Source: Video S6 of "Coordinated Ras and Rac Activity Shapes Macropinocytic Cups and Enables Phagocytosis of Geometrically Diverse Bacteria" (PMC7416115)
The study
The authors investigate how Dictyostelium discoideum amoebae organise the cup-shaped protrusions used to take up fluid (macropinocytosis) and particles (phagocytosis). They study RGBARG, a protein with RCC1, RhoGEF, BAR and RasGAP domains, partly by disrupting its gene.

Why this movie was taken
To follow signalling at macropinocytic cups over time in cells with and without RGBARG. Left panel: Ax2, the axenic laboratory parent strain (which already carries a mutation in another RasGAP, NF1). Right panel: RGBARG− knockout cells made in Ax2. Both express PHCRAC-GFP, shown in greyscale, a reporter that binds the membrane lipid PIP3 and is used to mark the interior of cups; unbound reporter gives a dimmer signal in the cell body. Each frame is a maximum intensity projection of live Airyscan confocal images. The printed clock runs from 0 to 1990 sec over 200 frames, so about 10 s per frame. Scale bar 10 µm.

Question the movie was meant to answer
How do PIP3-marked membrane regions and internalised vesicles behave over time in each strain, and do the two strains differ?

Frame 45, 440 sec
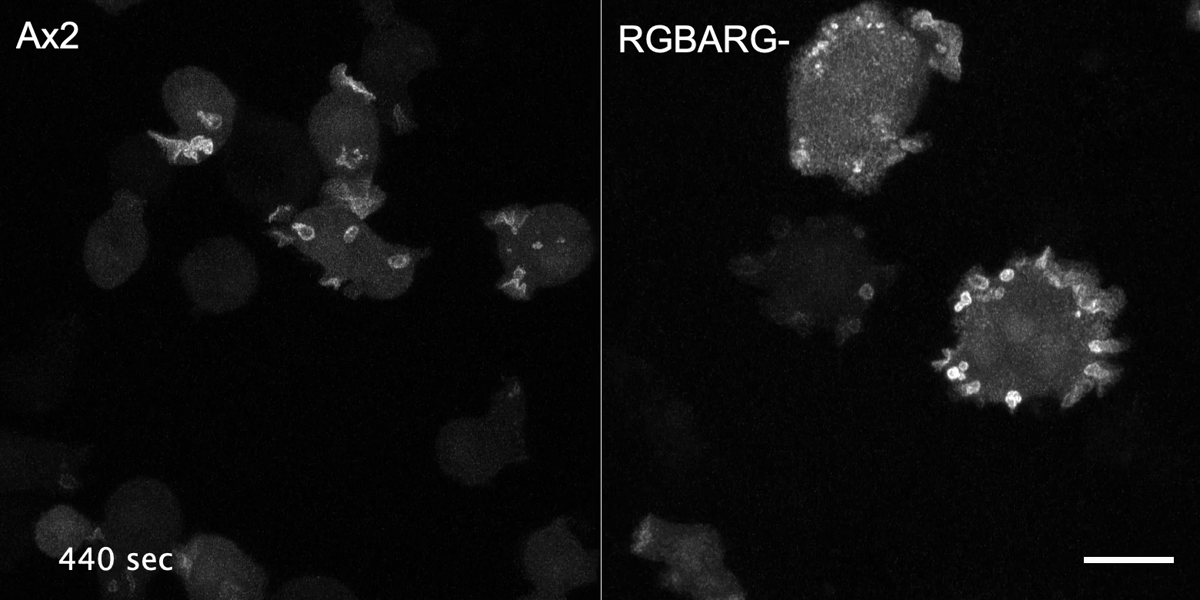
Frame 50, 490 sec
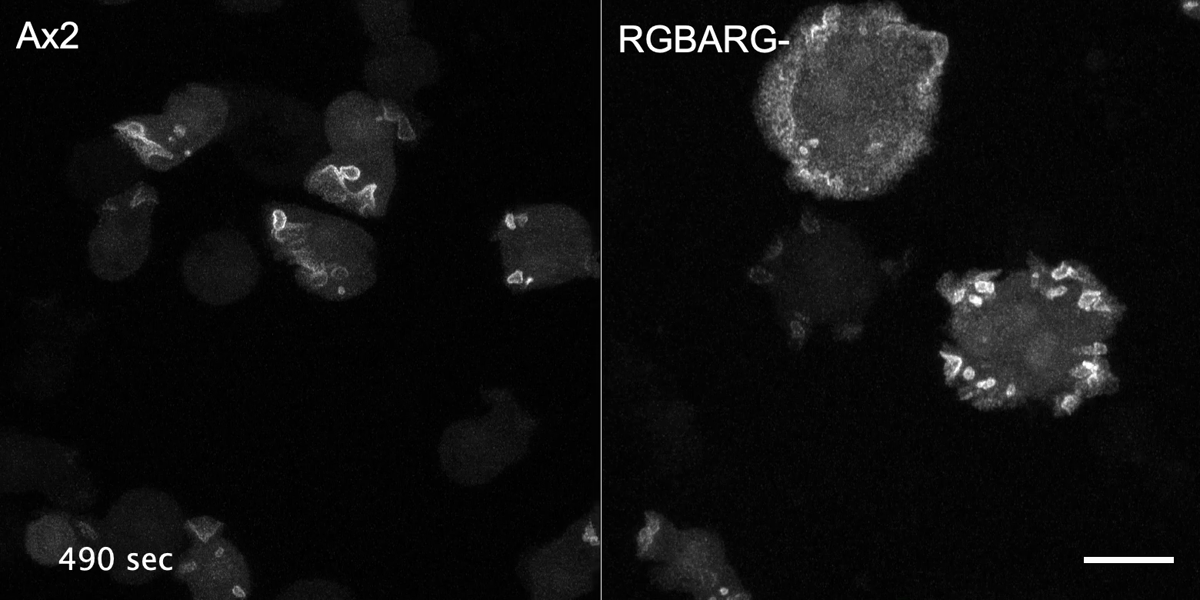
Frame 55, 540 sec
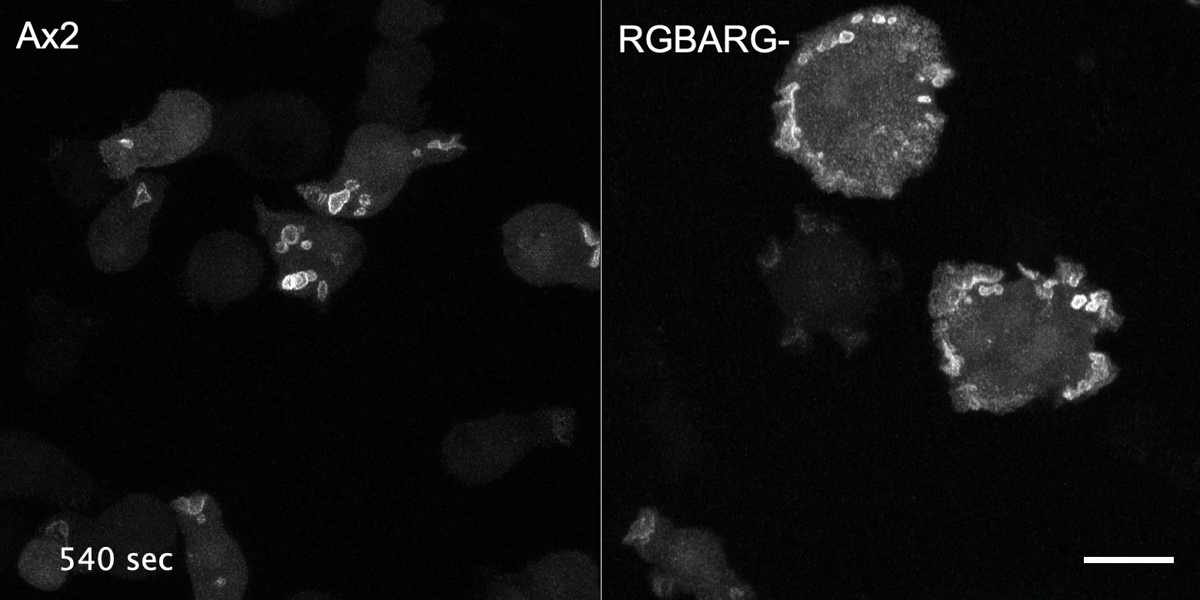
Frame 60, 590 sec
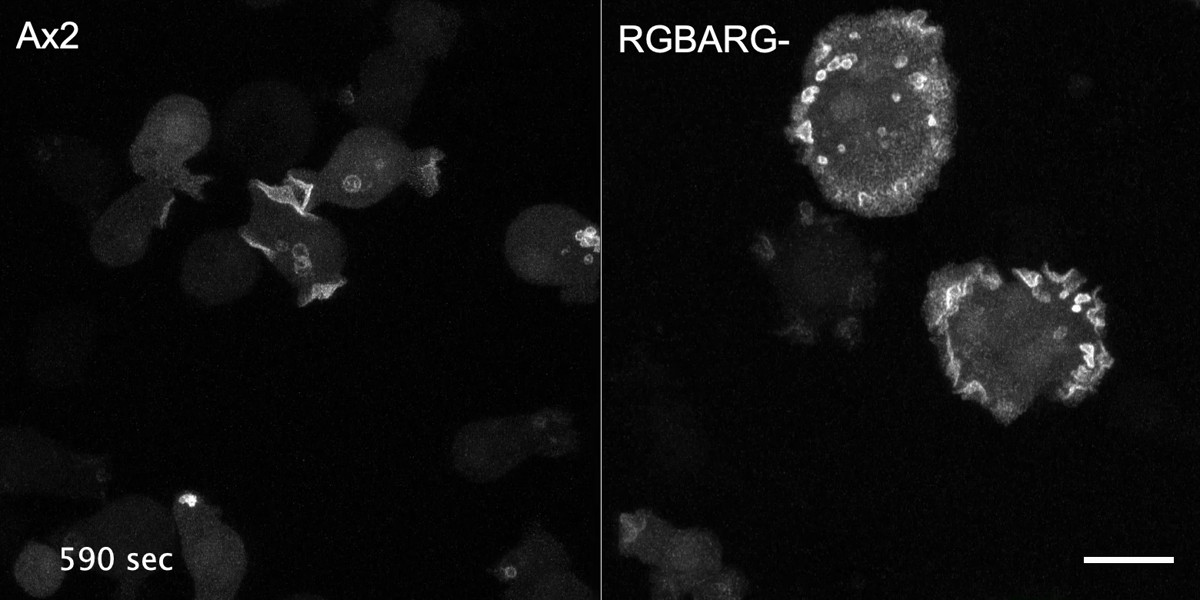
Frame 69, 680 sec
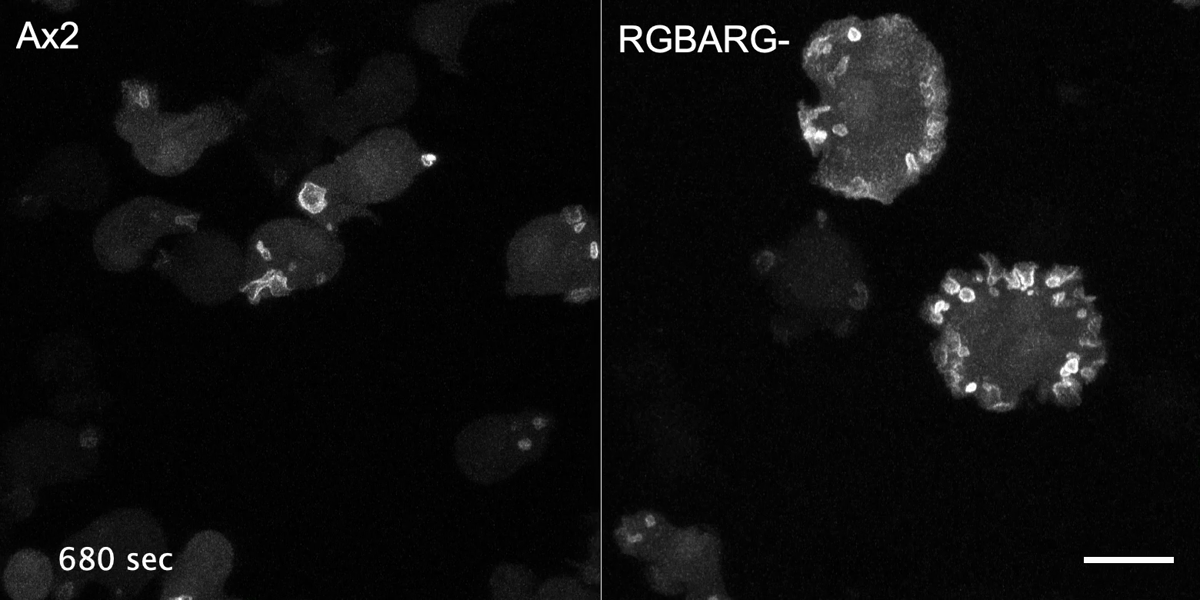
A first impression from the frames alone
Two Ax2 cells repeatedly place PIP3 cups at their mutual contact, including an elongated ring in the bridge between them. Seen: domains sit at or beside this contact at 440, 560-680, 840-850, 940-1080, 1130-1420, 1520 and 1640 sec. At 1640 a long narrow PIP3 ring lies in the thin bridge joining the cells, and it remains in the retracting protrusion at 1690. Inference: contact may locally trigger or anchor Ras/PIP3, like an attempt to engulf the neighbour, so some Ax2 domains may be contact-guided rather than spontaneous. If so, part of the apparent Ax2 confinement could come from neighbours, because the bright knockouts have fewer bright-cell contacts.

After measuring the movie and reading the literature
Two touching amoebae often aim cups at each other
In one pair of touching amoebae, PIP3-marked cups lay on the facing sides about twice as often as elsewhere and once stretched between the cells, but other touching cells show this only weakly and the movie cannot say whether touch triggers the cups.

Dictyostelium amoebae drink with cups marked inside by PIP3, thought to arise spontaneously. The first reader noticed that two Ax2 cells kept putting cups where they touched.

What is seen, in one pair: over frames 45-200 PIP3 lay toward the partner about twice as often as elsewhere (0.31 vs 0.17 and 0.37 vs 0.17). This exceeded randomly rotated 200-s blocks (p=0.046 and 0.0012) but not a single fixed rotation of each record. In 95% of frames at least one cell had PIP3 facing the other, against 68% expected. The pattern lapses: for about 250 s the upper cell put its cups elsewhere.

The bridge structure is real, once. At frames 162-165 an elongated ring lies in the upper cell's process, with a beaded thread to a vesicle in the lower cell. As the thread goes, the bright structure shortens from 5.1 to 3.1 µm, then fades. A cup closing while stuck to the neighbour would do this. A bite is possible but untested, with one colour and no 3D data.

Does touch cause the cups? The reader's test, birth position, is not significant: 10 of 20 births within 60° (p=0.09), with several misassigned. Beyond the pair, 5 of 7 touching Ax2 tracks had more PIP3 toward the contact (p=0.23), against 3 of 9 non-touching tracks toward their nearest cell. That is the predicted direction, but not established. Before contact the upper cell was already biased to the lower one (0.179 vs 0.024 over 7 frames); the lower was not (0.464 vs 0.446). Cup-led crawling bringing fronts together is thus at least part of the answer. In favour of touch, one wild-type DdB pair in Video S7 met, lost its first Ras patch, then lit a new line at the existing interface. RGBARG- interfaces are bright too. My automatic count in that movie went the other way for DdB and NF1-, but it failed its visual check and is set aside.

That neighbours explain Ax2's confined domains is not supported: isolated Ax2 cells have little PIP3-marked edge, and Figure S2E shows a large strain difference, though contact state is not given.

The source passages and figures examined do not address contact. The nearest known result is PIP3 patches at contacts of streaming cells and at particles (PMC5154761). What is left is one feeding pair and one stretched ring. A two-colour mix with fluid dye, filmed before and after collision, would decide.

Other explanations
(a) Contact also re-lights or holds PIP3 locally (about 35%). For: in mmc8 one DdB pair touches by frame 60, its first patch fades at 63-65, and a new line starts at the existing interface at frame 66 and lasts to ~114; fresh B patches at frames 146 and 175; touching 5 of 7 vs non-touching 3 of 9. Against: births and sign test not significant; long contact without cups in A.
(b) Chance persistence in one pair, plus projection or wrong-cell assignment (about 20%). For: fixed-rotation ranks 5/36 and 3/36; maximum projection, one colour, misassigned births. Against: block rotation and the either-cell test; two separate parallel lines in mmc8.
(c) For the ring only: biting off part of B (about 10%). For: thread ending at a B vesicle. Against: 1 event, one colour, no measurable transfer.
(d) Leftover bridge between daughters: excluded, because the cells were separate at frames 14-38.
Reader's further idea, that neighbours explain Ax2 confinement: not supported. Isolated Ax2 cells have low PIP3 occupancy (0.07), and Figure S2E gives ~20% of perimeter in Ax2 vs ~43% in RGBARG- for PHCRAC-GFP, 30 cells each. Whether those cells were touching is not stated.

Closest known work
PMC5154761 (opened by search terms) is nearest: PIP3 patches ringed by SCAR at head-to-tail contacts of streaming, aggregation-stage Dictyostelium (citing Dormann 2002), and PIP3 patches where cells touch particles. Same: PIP3 patch at a contact. Left as new: feeding Ax2 cells, one pair, and one stretched ring between them. It also reports that new cups mostly come from splitting, a rival for the births.
PMC8616307 (opened by search term): D. caveatum nibbles D. discoideum and itself; other species, no PIP3 link.
PMC3022777 (abstract opening only): cups on two-lobed particles sense curvature; a lead.
PMC7614961 (abstract opening only): normal cup closure.
PMC8479871, PMC11079865 (abstract openings only): PIP3 waves pinned by membrane curvature, including bending by crowding; a lead for a geometric cause.

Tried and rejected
Automatic contact scoring in mmc8 gave less signal at contacts than elsewhere for DdB (0.051 vs 0.120) and NF1- (0.024 vs 0.130) and about equal for RGBARG- (0.100 vs 0.087). That goes against the reading, but the overlay failed to cut cells at a contact line plain by eye, so it failed its positive control and counts neither way. Ring line profiles did not settle what fills the lumen. Automatic births were partly misassigned. The earlier pooled figure for other contacts (0.18 vs 0.105) is replaced by per-track counts.

